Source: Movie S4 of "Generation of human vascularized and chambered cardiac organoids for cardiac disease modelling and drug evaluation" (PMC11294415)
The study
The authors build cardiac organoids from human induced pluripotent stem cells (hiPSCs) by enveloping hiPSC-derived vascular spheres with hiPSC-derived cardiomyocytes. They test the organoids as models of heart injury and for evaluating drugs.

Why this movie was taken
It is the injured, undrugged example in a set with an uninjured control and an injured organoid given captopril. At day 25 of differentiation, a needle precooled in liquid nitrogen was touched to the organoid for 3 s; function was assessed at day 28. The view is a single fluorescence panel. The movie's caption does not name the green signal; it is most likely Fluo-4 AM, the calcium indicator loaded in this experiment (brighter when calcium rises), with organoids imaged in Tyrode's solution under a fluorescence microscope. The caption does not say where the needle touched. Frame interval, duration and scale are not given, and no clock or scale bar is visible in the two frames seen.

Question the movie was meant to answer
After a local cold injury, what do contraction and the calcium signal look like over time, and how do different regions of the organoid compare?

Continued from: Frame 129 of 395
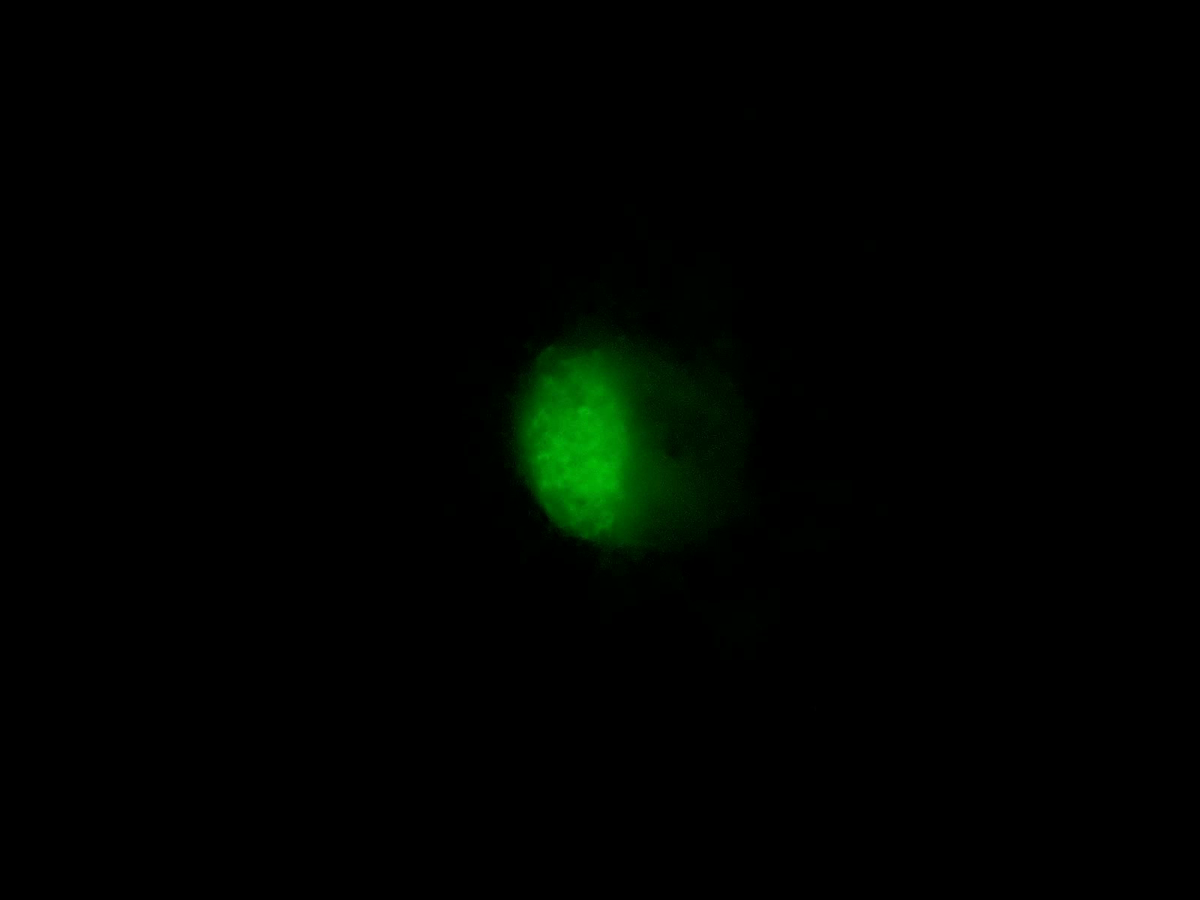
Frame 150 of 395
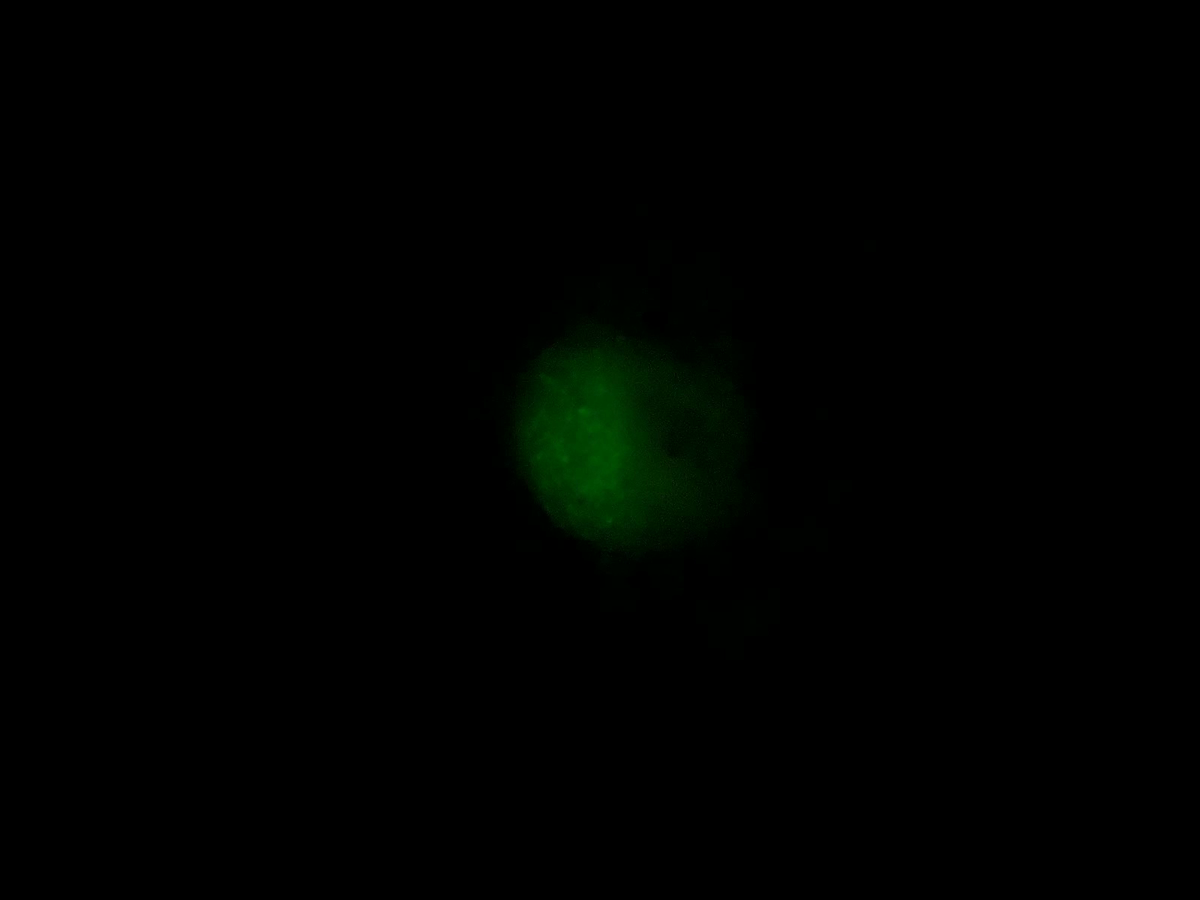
The surviving cardiomyocytes clear their fourth calcium load and return to rest. Most of the Fluo-4 drop comes between frames 129 and 133, with a slower fall to about 143 and little change through 150. The decay shows no secondary rise. In other injured heart muscle, overloaded sarcoplasmic reticulum can leak calcium and trigger extra beats, but nothing visible here suggests that. Only about 30 frames have passed since the last upstroke, so the next beat is not yet overdue.

Bright cells near the outer edge move most of the way back by frame 133 and settle by about 139, while Fluo-4 fades a little longer. The muscle thus nearly regains its position while a little calcium remains. Other hiPSC-derived cardiomyocytes filmed with Fluo-4 also relax along a steeper slope than their long calcium tail (PMC5754453), probably because the dye still reports levels too low to hold sarcomeres shortened.

The injured-looking half shows no delayed transient after its neighbour's beat, which argues against excitation merely crossing the boundary slowly.

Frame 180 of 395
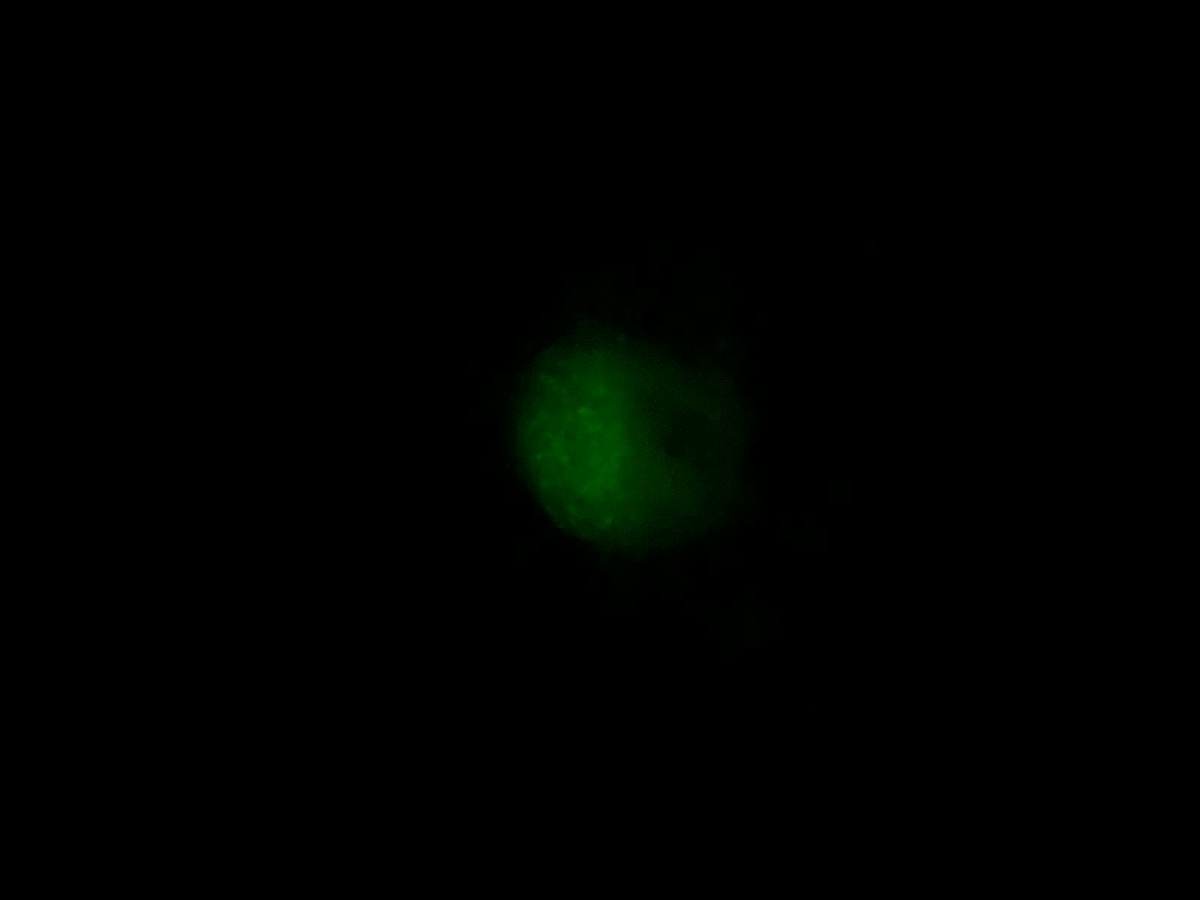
The surviving cardiomyocytes complete a fifth calcium cycle and are nearly back at rest. Fluo-4 is low at frame 150, already close to its maximum by 155, brightest near 160, well down by 165 and close to baseline by 175 to 180. This upstroke comes roughly 30 to 35 frames after the fourth, so the slightly longer previous interval was not the start of progressive slowing. Resting signal at 180 closely matches 150, so calcium entry and release are still balanced by removal.

Cells near the outer edge shift inward by 155, remain displaced at 160 and mostly return by 170, so contraction still accompanies each transient. Tissue toward one end of the active half reaches a lower peak. It was also dimmer at rest, so less dye or thinner tissue is as likely as weaker calcium release.

The injured-looking half again fires no transient of its own. The damage evidently leaves rhythm-making intact in the remaining muscle, though only the uninjured control could show whether its rate or strength is normal.

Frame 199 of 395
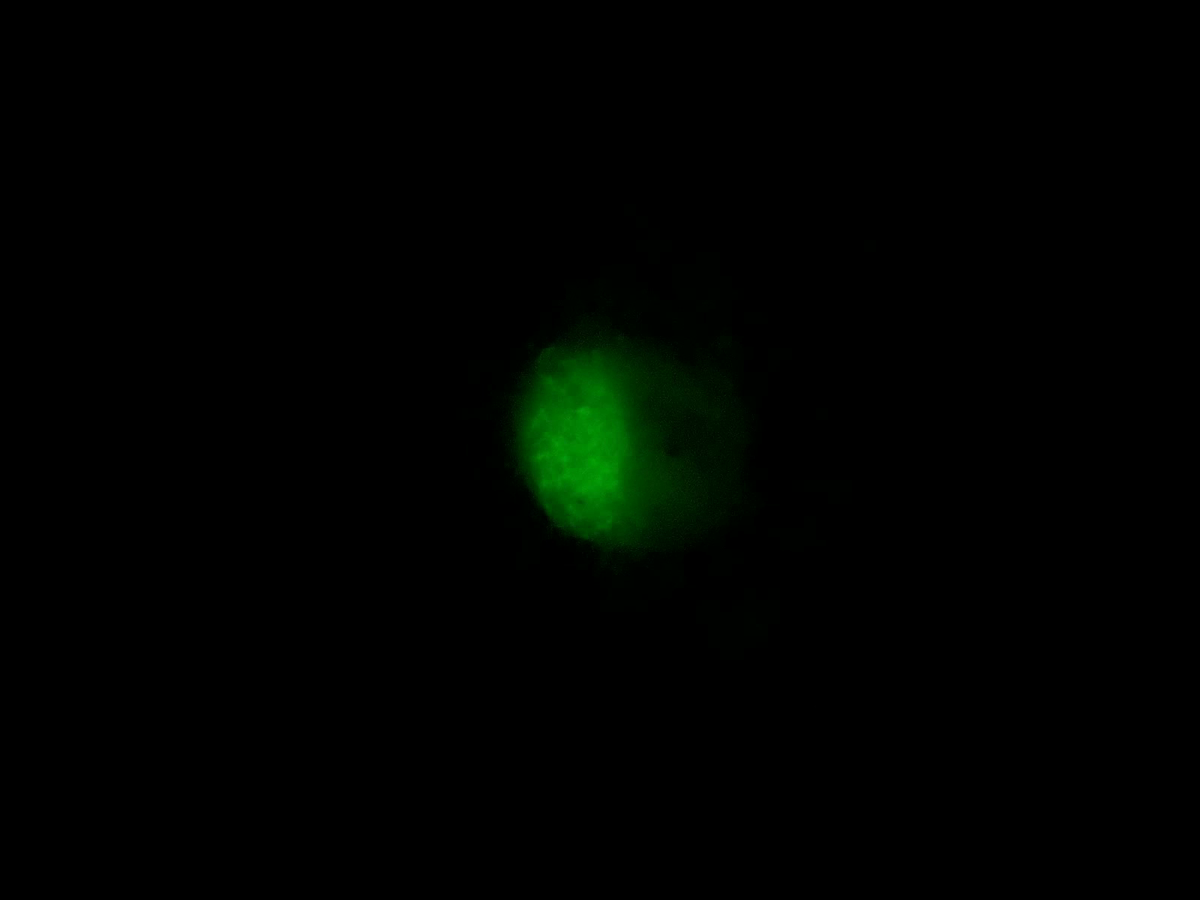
The surviving cardiomyocytes fire a sixth time and are already clearing the calcium. Fluo-4 stays at rest through frame 186, jumps across the active half by 189, is brightest near 193, and falls through 196 to 199. Six upstrokes now average about 35 frames apart, so their pacing has neither sped up nor slowed detectably, as expected if one pacemaking group, or an undisclosed stimulus, drives the coupled tissue.

A streak near the outer edge has already moved inward by 189, while a spot deeper in barely moves. By 199 the streak is about halfway back, and so is Fluo-4's rise. A second bright streak on the outer edge shifts slightly the opposite way, so the tissue is deformed unevenly rather than drawn inward as a whole. Muscle bundles pulling against one another could do this, though cells of unequal brightness can also make texture appear to move.

A small dark spot within the active half stays dark through the beat, so it is probably a gap or an unloaded cell. The injured-looking half again gains only a glow that weakens away from the boundary, with no separate transient.

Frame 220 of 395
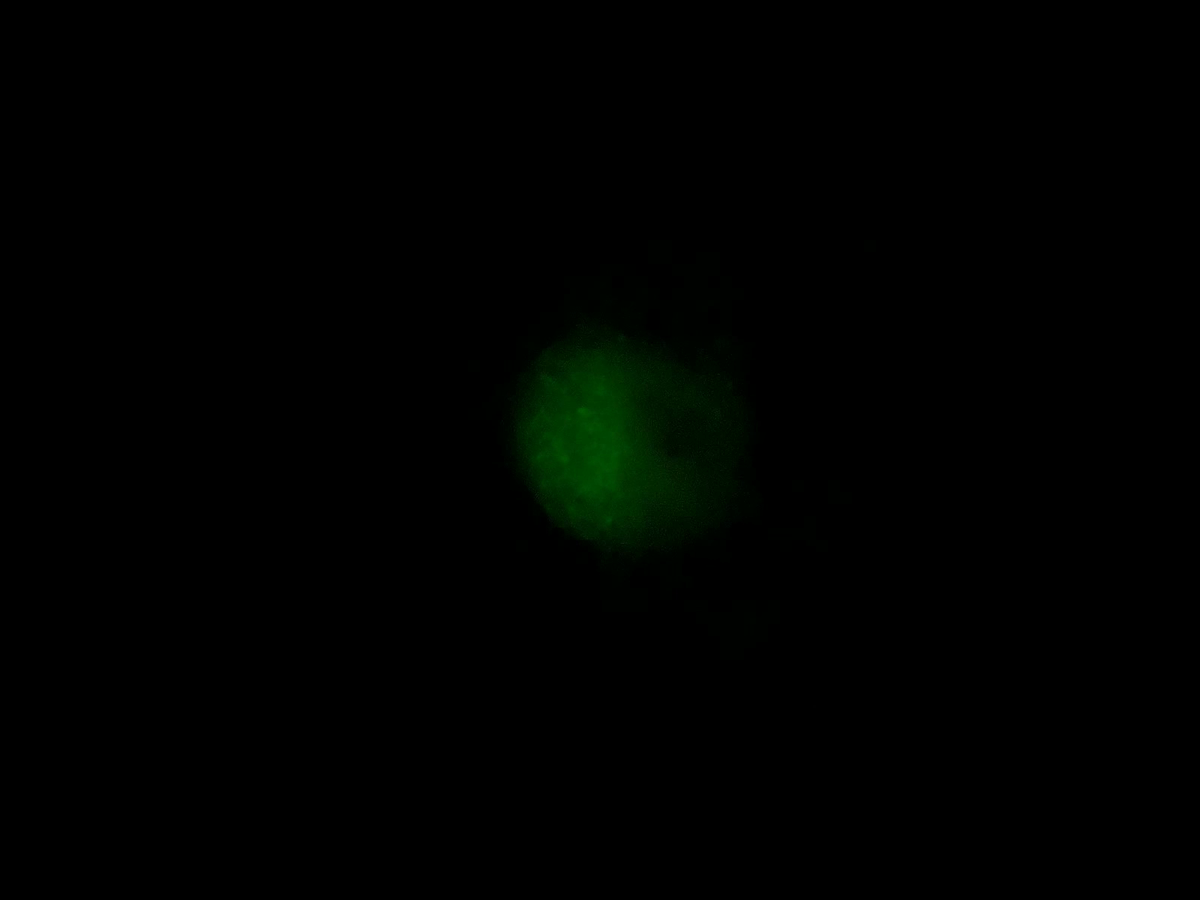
The surviving cardiomyocytes clear their sixth calcium load and return to rest. Fluo-4 drops most between frames 199 and 203, eases to about 213, then barely changes through 220. The active half again dims nearly together, so no part of it lags noticeably in calcium removal. No seventh upstroke has begun; at the earlier spacing it is only just coming due.

A streak near the outer edge makes its last small outward shift early in the decay, while a deeper spot stays put, so relaxation is again almost complete before Fluo-4 levels off.

As the active half rests, the contrast across the boundary shrinks markedly. Much of the regional difference at peak therefore comes from calcium cycling, not just from unequal dye. The injured-looking half keeps its faint glow and dark patch with no late transient, so three days after injury it still contributes no detectable beat, although too little dye could hide one.

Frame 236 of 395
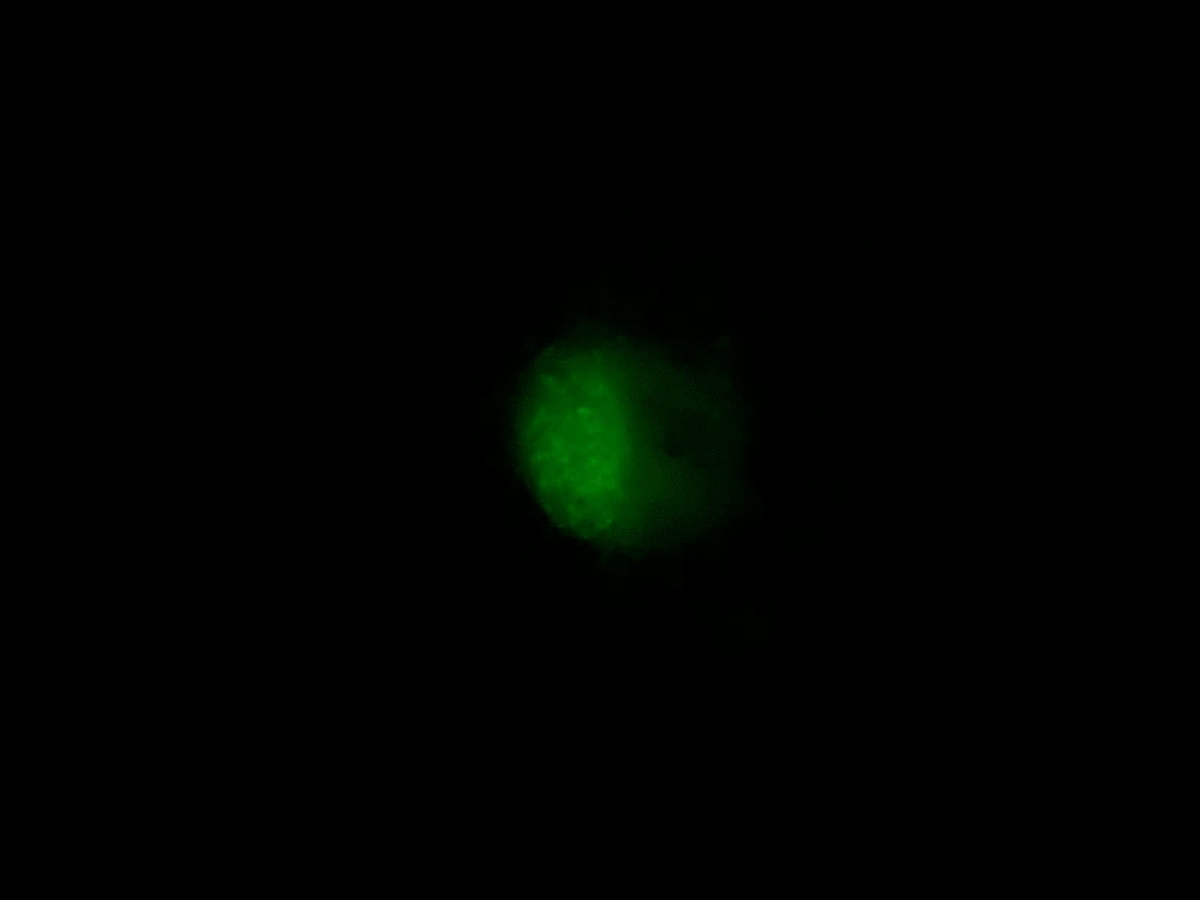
The surviving cardiomyocytes fire a seventh time and are partway through clearing the calcium. Fluo-4 has gained most of its rise by frame 223, climbs more gently to a peak near 228, then falls quickly through 231 and 233, and is still above rest at 236. The upstroke comes about 34 frames after the sixth, so the rhythm holds. The rise outpaces the fall, as expected when open calcium channels pass ions far faster than SERCA and the exchanger can pump them away.

The end of the active half that peaks lower rises and falls in step with the rest. It is therefore probably still coupled, not activated late.

A streak near the outer edge is displaced inward by 223, stays largely there through about 230, and is mostly back by 232 to 236, while a deeper spot moves much less. A small movement, probably contraction, thus still accompanies each calcium release. In the injured-looking half, the darkest spot stays in place and darker than its surroundings. The glow that rises and fades around it weakens away from the boundary, as light spreading from the active muscle would.

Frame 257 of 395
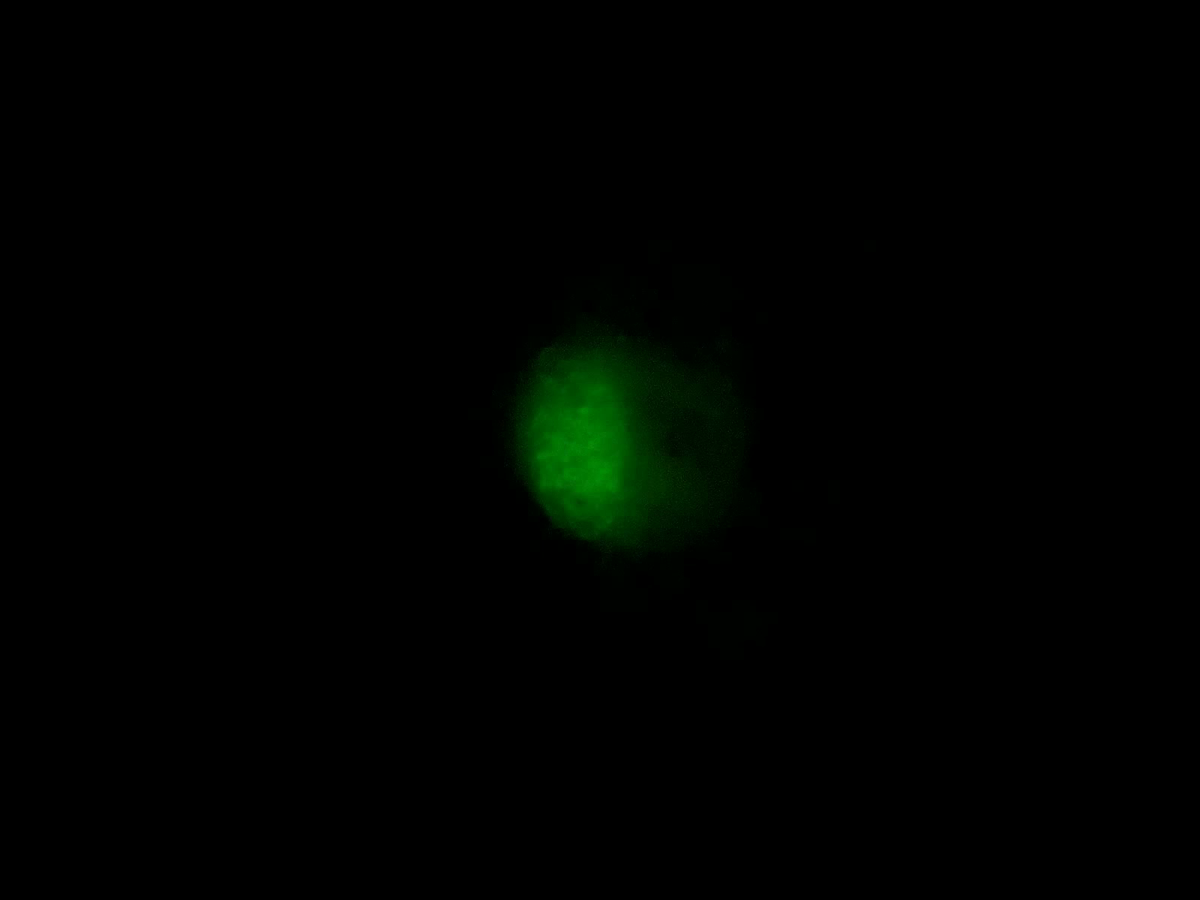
The surviving cardiomyocytes finish clearing their seventh calcium load, rest briefly, then fire an eighth time. Fluo-4 falls through about frame 243, changes little from 247 to 253, and has jumped well above its frame 236 level by 257. The new upstroke comes about 34 frames after the seventh, so pacing remains steady. The resting gap probably lets the calcium channels recover and the sarcoplasmic reticulum refill, which would explain how the cells release calcium strongly again.

At 257 the middle of the active half is much brighter than its two ends. That could hint that excitation reaches the ends slightly later, but the straight edges follow video compression blocks, so this is no evidence of a wavefront.

The streak near the outer edge already sits inward, while a deeper spot barely moves, so any shortening has begun with the calcium rise. The far part of the injured-looking half gains almost nothing, and its dark patch persists, so this release again fails to recruit it.

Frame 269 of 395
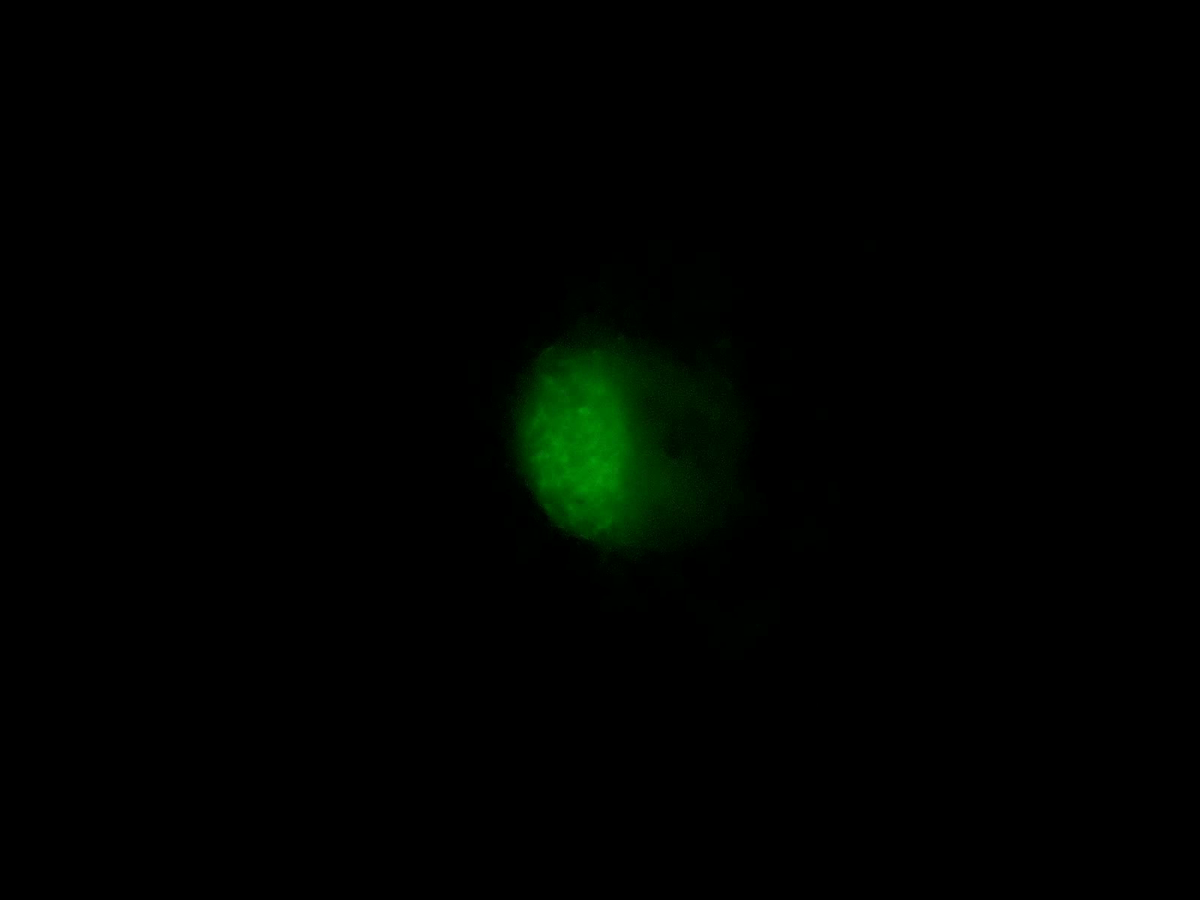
The surviving cardiomyocytes complete the upstroke of their eighth beat and clear much of its calcium. Fluo-4 is already strong across the active half by frame 259, peaks near 261 and falls quickly from 265 to 269, when it is only about as bright as at 257. Both ends rise and fall with the middle, so no delayed activation is resolved and the uneven onset at 257 remains best explained by compression.

The streak near the outer edge is farthest inward around 258 to 260 and is more than halfway back by 269, while the deeper spot hardly moves. At similar Fluo-4 signal, it is thus displaced more early in the rise, at 257, than late in the fall. Other hiPSC-derived cardiomyocytes start contracting only after calcium begins to rise and may relax slightly ahead of it (PMC5754453), so the early return fits muscle. The nearly full shift so early in the rise does not fit as well and may be partly apparent, as brighter cells or compression change the texture.

The injured-looking half's darkest spot stays fixed, and only a glow that weakens away from the boundary follows its neighbour. Even at peak release, excitation or pull from the living muscle produces no separable response there.

